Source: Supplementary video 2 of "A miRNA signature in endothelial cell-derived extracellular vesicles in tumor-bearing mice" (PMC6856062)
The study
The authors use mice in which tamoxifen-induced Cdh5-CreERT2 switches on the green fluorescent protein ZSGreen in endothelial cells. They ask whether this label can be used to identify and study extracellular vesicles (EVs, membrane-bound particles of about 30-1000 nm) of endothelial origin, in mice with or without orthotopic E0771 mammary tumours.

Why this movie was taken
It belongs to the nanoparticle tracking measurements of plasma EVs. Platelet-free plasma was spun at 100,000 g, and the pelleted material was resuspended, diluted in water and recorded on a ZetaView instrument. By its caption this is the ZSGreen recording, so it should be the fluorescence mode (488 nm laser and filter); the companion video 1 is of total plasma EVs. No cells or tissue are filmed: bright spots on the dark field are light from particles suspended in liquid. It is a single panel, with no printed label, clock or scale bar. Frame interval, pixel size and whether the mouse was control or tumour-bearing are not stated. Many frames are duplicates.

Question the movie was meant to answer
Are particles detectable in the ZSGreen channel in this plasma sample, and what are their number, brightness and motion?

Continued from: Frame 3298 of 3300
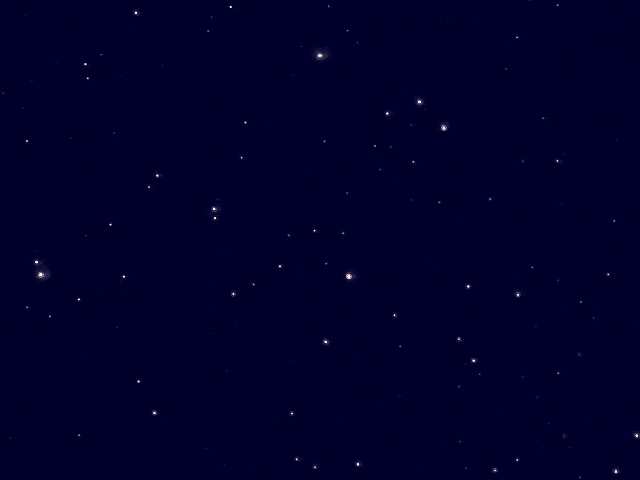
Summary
Endothelial cells shed EVs into plasma, and in these mice endothelial EVs should carry ZSGreen as cargo. The movie shows particles pelleted from such plasma, away from cells. At frame 1, several dozen lie apart, with widely varying brightness. Liquid drift carries bright and faint particles together, while neighbours shift slightly against one another, as Brownian motion would produce. The whole field is replaced ten times, each time within one recorded step and every 300 frames (301, 601 and so on to 3001). Eleven equal blocks fit the 11-position scan used on this instrument (PMC11080698), so they are sampling, not vesicle loss. Drift speed roughly doubles up to the fourth block, then falls to about a quarter of that peak by the last while its direction turns; the independent steps stay the same size. A very bright, lobed body crosses from about 1381 to 1459, and a second from about 1849 to 2059. Both change outline without visibly shedding fragments. Some particles flash repeatedly from the first block (1-121) to the last (3001-3298) while neighbours stay steady, so rotation of irregular bodies is likelier than changing cargo, though depth also contributes. The suspension remains dilute, without progressive clumping.

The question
The movie answers this partly. Particles are clearly detectable: about 50 clear spots per field early and about 75 later, if this is the ZSGreen channel as captioned. The companion total-EV recording holds roughly seven to ten times more at the same display threshold, but unknown settings and dilutions prevent reading this as a labelled fraction. A concentration cannot be read, because dilution, sampled volume and detection threshold are not given. Brightness runs from barely above background to saturated, and is unstable in some particles throughout (for example 601-775, 1057-1195, 1945-2095). Motion is shared drift plus independent steps whose spread grows in proportion to time (3001-3298), but the unknown frame interval and pixel size prevent sizing. The movie does not show that the signal is ZSGreen or that the particles are endothelial EVs, nor can it compare control with tumour-bearing mice.

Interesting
1. Some particles flare and dim repeatedly, often tenfold or more (601-871, 1945-2095, 2701-3298). They may be asymmetric aggregates scattering laser light that leaks through the filter. I am moderately confident of rotation, less so of leakage. Reporter-negative plasma, non-fluorescent beads and detergent lysis would test this.

2. A few bodies are extremely bright and lobed (1381-1459, 1861-1975). They could be EV clusters, protein aggregates or platelet debris that survived preparation. They entered from upstream, so they did not form in view, but their identity is a guess. The total-EV recording contains similar star-shaped bodies, so such patterns are not special to this channel. Electron microscopy, CD41 staining and size-exclusion chromatography could separate these possibilities.

3. Close pairs mostly separate or change spacing (2101-2260, 2458-2995), so EVs here probably show little lasting attachment. I am fairly confident for the followed pairs, but the water diluent may alter interactions and the view is a projection. Dilution series and mixing of two differently labelled EV populations, in buffer and in plasma, would test whether they aggregate.

